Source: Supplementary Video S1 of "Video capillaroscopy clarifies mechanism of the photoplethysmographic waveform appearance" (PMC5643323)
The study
The authors film capillaries in the nailfold of healthy volunteers (aged 23–36, seated at rest, 22–24 °C) through a custom 5× microscope, with the ECG recorded at the same time. They measure red blood cell movement and the light returned by the skin, to study where the photoplethysmographic (optical pulse) signal comes from.

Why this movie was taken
It is the microscopic video offered for visual inspection of blood moving through a capillary loop. No dye or label is used: the finger is lit with white light (400–700 nm) and recorded with a colour camera, and contrast comes from light absorption by haemoglobin in red blood cells. Single panel with printed title and author text; no clock or scale bar. Recordings in the study were made at 200 frames per second, with a focusing depth of about 50 µm, and were computationally stabilised for analysis. The playback speed, magnification, any cropping, and whether this clip was stabilised are not stated.

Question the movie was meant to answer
How do the red blood cells look and behave inside a capillary loop over time?

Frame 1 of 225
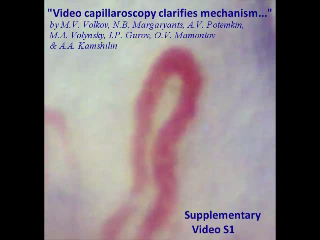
A nailfold capillary is a hairpin in a dermal papilla: an arteriole feeds one limb, red cells round the apex, and the other limb drains to a venule. Its wall is a single endothelial layer with pericytes, thin enough for oxygen and solutes to exchange with the surrounding skin. Neither wall nor plasma absorbs much light, so what we see is the haemoglobin-filled red cell column, and its edge marks the cells rather than the endothelium. In other work, red cells pass through such loops in deformed single file or small clusters, separated by plasma, at speeds that vary with the heartbeat. The movie asks how that column looks and moves, as a step toward locating the source of the optical pulse.

Here the loop is perfused, with red cells filling the apex and most of both limbs. One limb is narrower and paler, the other wider and denser; venous limbs are usually the wider, so blood probably enters by the narrow one, though a still frame cannot show direction. Uneven density along the narrow limb suggests unevenly spaced cells. Its column nearly vanishes near the base, which could be a plasma gap or the vessel dipping out of focus; only a gap should travel. A fainter neighbouring loop probably lies deeper or holds fewer cells.

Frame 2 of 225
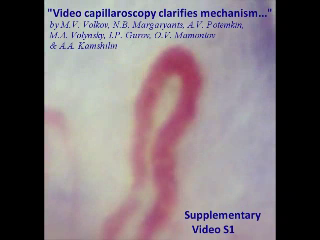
Red cells in the narrow limb seem to be advancing toward the apex. Near the base, the cells on both sides of the pale gap now lie slightly closer to the apex: the column ahead ends higher up the limb, and the column behind has followed it. The shift is less than one column width, but the loop's outline stays put, so finger movement is an unlikely cause.

This favours a plasma gap carried between two groups of red cells over a fixed out-of-focus stretch, and it fits blood entering by the narrow limb. One small step is weak evidence, though, and the gap needs to keep travelling to settle it. Such gaps probably form upstream, where red cells enter the capillary unevenly, and they make flow visible when individual cells are too tightly packed to resolve. The wide limb stays densely filled, with no comparable gap to track, and neither limb clearly changes width.

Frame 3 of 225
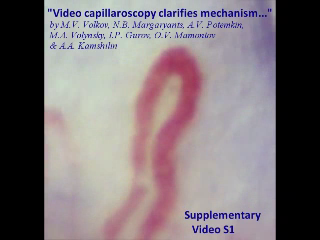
Blood is flowing up the narrow limb, so this is the arterial side of the loop. The pale gap has advanced again toward the apex, by roughly one column width, and red cells now fill the bend where it lay before. A fixed out-of-focus stretch could not fill in this way, so the gap is being carried by the flow.

The red cells ahead of and behind the gap advanced by similar amounts and its length changed little, so the blood is moving here almost as a train. In capillaries generally, red cells nearly fill the lumen and push the plasma between them along as short plugs. The gap need not be plasma alone: a white cell lacks haemoglobin and would also look pale, and at about one column width long, this gap could hold one.

The wide limb remains densely filled, without a boundary clear enough to follow, and the limbs show no clear change in width.

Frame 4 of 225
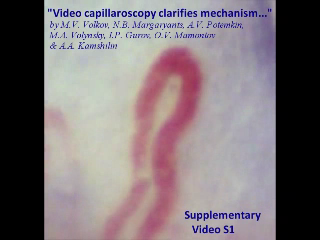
Red cells keep moving up the arterial limb, carrying the pale gap about another half column width toward the apex. The cells behind it now occupy more of the bend, and those ahead have withdrawn by a similar distance, so the gap roughly keeps its length. Farther up the same limb, the junction between a dense group of cells and a paler stretch seems to have shifted by a similar amount. That second landmark supports train-like flow along much of the limb, and suggests the paler stretch holds more widely spaced cells.

The step is shorter than the last one, but that does not show that flow slowed. In this clip one frame step in three is about twice as long as the other two, in both limbs alike, probably because the frames are unevenly spaced in time, so speed can only be compared over groups of three steps. The gap's steady travel does not separate plasma from a white cell, since a white cell squeezed through the lumen could move with the train too.

The venous limb still lacks a marker that can be followed reliably, and neither limb clearly changes width.

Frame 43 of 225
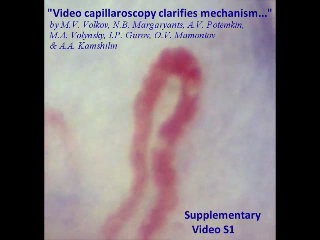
The venous limb is now draining two cell-poor gaps that both came up the arterial limb, which confirms it as the outflow side. The first, seen in the arterial limb at the start, rounded the apex at about frame 20 and now lies midway down. A second entered at the base of the arterial limb around frame 9, followed about a dozen frames behind, and is now just past the apex. The arterial limb has closed behind them into a continuous red cell column, so the supply alternates between dense trains and short breaks.

The gaps do not stay the same shape. In the narrow limb both spanned nearly the whole lumen. Through the bend the first kept mainly to the inner side, with red cells filling the outer part, while the second is now paler on the outer side. Red cells therefore sit beside a plasma pocket or white cell where the lumen widens.

The first gap advanced about three-quarters of a column width per frame in the arterial limb and only about a fifth per frame here. The wider lumen accounts for part of this, since the same volume flow moves more slowly in a larger cross-section. Flow in the whole loop also fell by about a third, because both limbs slowed together. The venous column looks slimmer near the apical gap, probably from sparse filling rather than wall constriction, since the loop's course is unchanged.

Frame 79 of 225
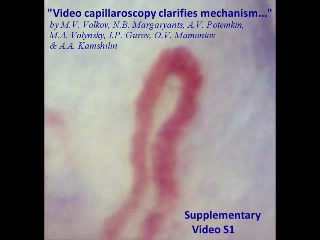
Flow has carried the venous gaps downstream, and red cells have filled in behind them. The leading gap left through the venous base at about frame 72. The cell-poor stretch now near the base is the second gap, which was just past the apex at frame 43, so it has drained nearly the whole venous limb without being dispersed. A dense column follows it from the apex down.

On the way it lengthened, and around frames 64–70 a thin oblique band of red cells lay across it, splitting it in two before it shortened again. Red cells can therefore shift within a gap as it travels. Some haemoglobin persists across it now, which fits either plasma thinly mixed with cells or a white cell with red cells beside it.

Where the column looked slim beside the apical gap, it has regained its width while the loop kept its course. This supports sparse local filling over a constricted wall.

Flow through the whole loop is a little slower than at frame 43, by roughly a fifth, and never reversed. The arterial limb stayed continuous and no new full-width gap entered it, so red cell supply was steadier than in the opening frames. Without the ECG the slowing cannot be tied to a phase of the heartbeat.

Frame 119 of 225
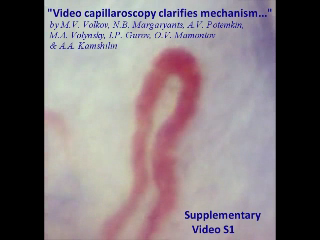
Flow through the loop has just surged. It first slowed to its lowest speed so far around frames 90–104, then rose over about a dozen frames to roughly 1.7 times that speed by frames 116–119. Both limbs changed together, as they must where one unbranched tube carries the same blood, so the cause lies in the pressure driving the whole loop or its resistance, not in one segment. A pulse wave could do this, but with no ECG trace or clock it cannot be identified as a heartbeat.

Blood cleared the last venous gap through the base by about frame 88, and no full-width gap has followed. That stretch was therefore a passing shortage of cells, not a fixed narrowing. Red cells now form a continuous column through both limbs.

A shallow notch on the outer side of the venous column has been carried down from the upper venous limb over the last ten frames or so and now lies midway. It may be a small plasma pocket or a white cell beside the train; the image cannot tell which.

The apex remains the densest part, as in earlier frames, probably because of its depth or the path of light through it rather than a standing crowd of cells. The red cell column keeps its width in the arterial limb, so flow sped up without a visible change in calibre.

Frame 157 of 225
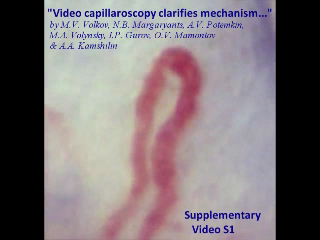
The arterial limb has delivered another cell-poor gap, which is now crossing the apex. It entered at the base around frame 131 and moved up the limb between two red cell trains, spanning nearly the whole lumen by about frame 142. By frame 147, where the limb widens, red cells had closed in along its outer side, and it has since travelled as a pocket against the inner wall. The first gap of the movie also kept to the inner side through this bend.

This change of shape fits a body of roughly fixed volume, either plasma or a white cell, that fills the narrow limb but leaves room for red cells beside it in the wider bend. Its place on the inner side may reflect how the trains are steered around the curve, which is a guess.

The surge seen around frame 119 passed: flow eased by nearly a third until about frame 149, then quickened again by about a quarter in both limbs by the present frames. The speed of the whole loop therefore rises and falls repeatedly, but the phase of the heartbeat cannot be read from this.

The outer notch midway down the venous limb drained toward the base rather than filling in, so it was a feature of the passing blood and not of the wall. The loop keeps its course.

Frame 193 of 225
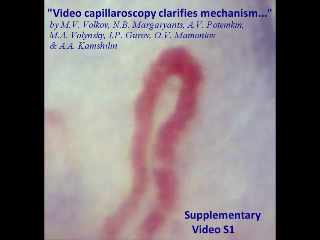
The gap midway down the venous limb is the pocket that was crossing the apex at frame 157, so it has stayed intact through the bend. It followed the inner side into the venous limb, with red cells filling the outer part, and by about frame 184 it again extended across most of the lumen, still palest on the inner side. The cells behind it have advanced slightly more than those ahead, so it shortens a little, and the trains need not move in perfect lockstep.

The gap is now slightly shorter than the column is wide. That does not exclude a white cell: in other nailfold work, gaps about as long as the capillary is wide are counted as white cells (PMC5871877). A plasma pocket remains possible too, and the image cannot decide.

A narrower, slanting slit appeared on the outer side of the apex at about frame 178, moved into the upper venous limb, and has nearly faded. Small irregularities in packing thus seem to come and go between the larger gaps.

Lower down, the column looks paler at the bend near the venous base, but it usually does there, so this is probably depth or geometry rather than a second break. Flow has eased by about a third since frame 158, in both limbs. The arterial limb is continuous and about as dense as usual, so no new full-width gap has entered.

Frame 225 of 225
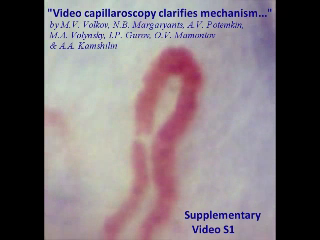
Flow is recovering from its slowest stretch of the movie. The whole loop slowed after frame 200, was slowest around frames 209–212, and has since sped up by about 40%, in both limbs together. The gap now halfway up the arterial limb shows the same trend: it covers about two column widths in three steps, whereas it entered slowly around frame 212. Its long final step is not itself evidence, since every third step in this clip is long. A pressure pulse could accelerate flow this way, but without the ECG this cannot be called systole, and a fall in resistance would look similar.

This gap interrupts the red cell column almost completely and is about as long as the column is wide. A paler, sparsely filled stretch of cells preceded it up the limb, so the shortage began before the clear break. It could be a plasma plug or a white cell filling the lumen. The cells behind it form a slimmer column with a rounded front, probably because they are packed less fully across the lumen.

The midway venous gap drained out through the base at about frame 213, and the venous column is now continuous. Each gap that could be followed from entry to exit took about 80 frames, roughly two-thirds of them in the wider venous limb. Red cells thus crossed this loop throughout, always in one direction, in unevenly packed trains whose speed varied.

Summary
An arteriole feeds red cells into the narrow limb of a nailfold capillary loop. They round the apex and drain through the wider venous limb, while plasma and red cells exchange oxygen and solutes across the thin wall. Haemoglobin makes the red cells visible, so pale gaps mark cell-poor blood.

Four large gaps crossed or entered the loop. The first was in the arterial limb at frame 1, rounded the apex at about frame 20 and left at about frame 72. The second entered around frame 9, rounded the apex near frame 34 and left by about frame 88. These two are the venous gaps at frame 43, and the second is the pale stretch at the venous base at frame 79. The third entered around frame 131, was the pocket at the apex at frame 157 and the midway venous gap at frame 193, and left at about frame 213. The fourth entered around frame 212 and was halfway up the arterial limb at the end.

The second and third each took about 80 frames to cross, some 25–28 in the arterial limb and about 54 in the venous limb. Followed along the whole loop, the gaps always moved from arterial to venous side, with no reversal. The loop kept its course. Playback speed is unknown and frames are probably unevenly spaced, so frame counts cannot be converted to seconds.

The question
Largely answered for behaviour, less so for appearance. Red cells look like a nearly continuous haemoglobin-filled column, and they behave as unevenly packed trains separated by short cell-poor gaps that keep their identity from one limb to the other. Gaps move faster in the narrow limb than in the wide one, as a single stream should when its channel widens.

Speed also varied in time, in both limbs together. Flow was fast at the start, slowed until about frame 100, surged near frames 116–119, rose again near frame 158, was slowest near frames 209–212, and was recovering at the end. Peak and trough after the opening frames differed about twofold. The column's width showed no matching change, so speed varied without a visible change in calibre. In earlier work capillaries were held not to pulsate in blood filling, and the optical pulse was attributed to arteries deforming the dermis (PMC4440202). The steady width is compatible with that but does not test it.

Individual cells are not resolved, so their shape and deformation remain unknown. Without an ECG or time scale, this movie cannot show whether the speed changes followed the heartbeat, or where the optical pulse arises.

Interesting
Large gaps arrive irregularly. The second followed the first by about a dozen frames, the third came some 120 frames later and the fourth about 80 after that. This may reflect uneven red cell entry at the upstream branch, or the arrival of single white cells. I am confident of the irregularity, not its cause. Filming the feeding arteriole and loop together with an ECG would help separate upstream partitioning from pulsatile effects.

The first and third gaps hugged the inner side of the bend. Both spanned nearly the whole narrow limb, left red cells beside them on the outer side at the apex, and reached across most of the venous lumen again lower down. The second did not clearly do so: past the apex it was paler on its outer side. A fixed volume of plasma or a white cell could behave this way, and nailfold gaps about as long as the capillary is wide have been used as white cell markers (PMC5871877). I am unsure which these are. Imaging with leukocyte-sensitive contrast, such as the oblique back-illumination used in human oral mucosa (PMC10587353), could distinguish them.

The surges are shared by the whole loop. Because both limbs speed up and slow together, the cause probably lies in driving pressure or in resistance outside the filmed segment. My confidence in the shared changes is high, and in the cause moderate. A recording with a clock, evenly spaced frames and an ECG would show whether each surge is one heartbeat.

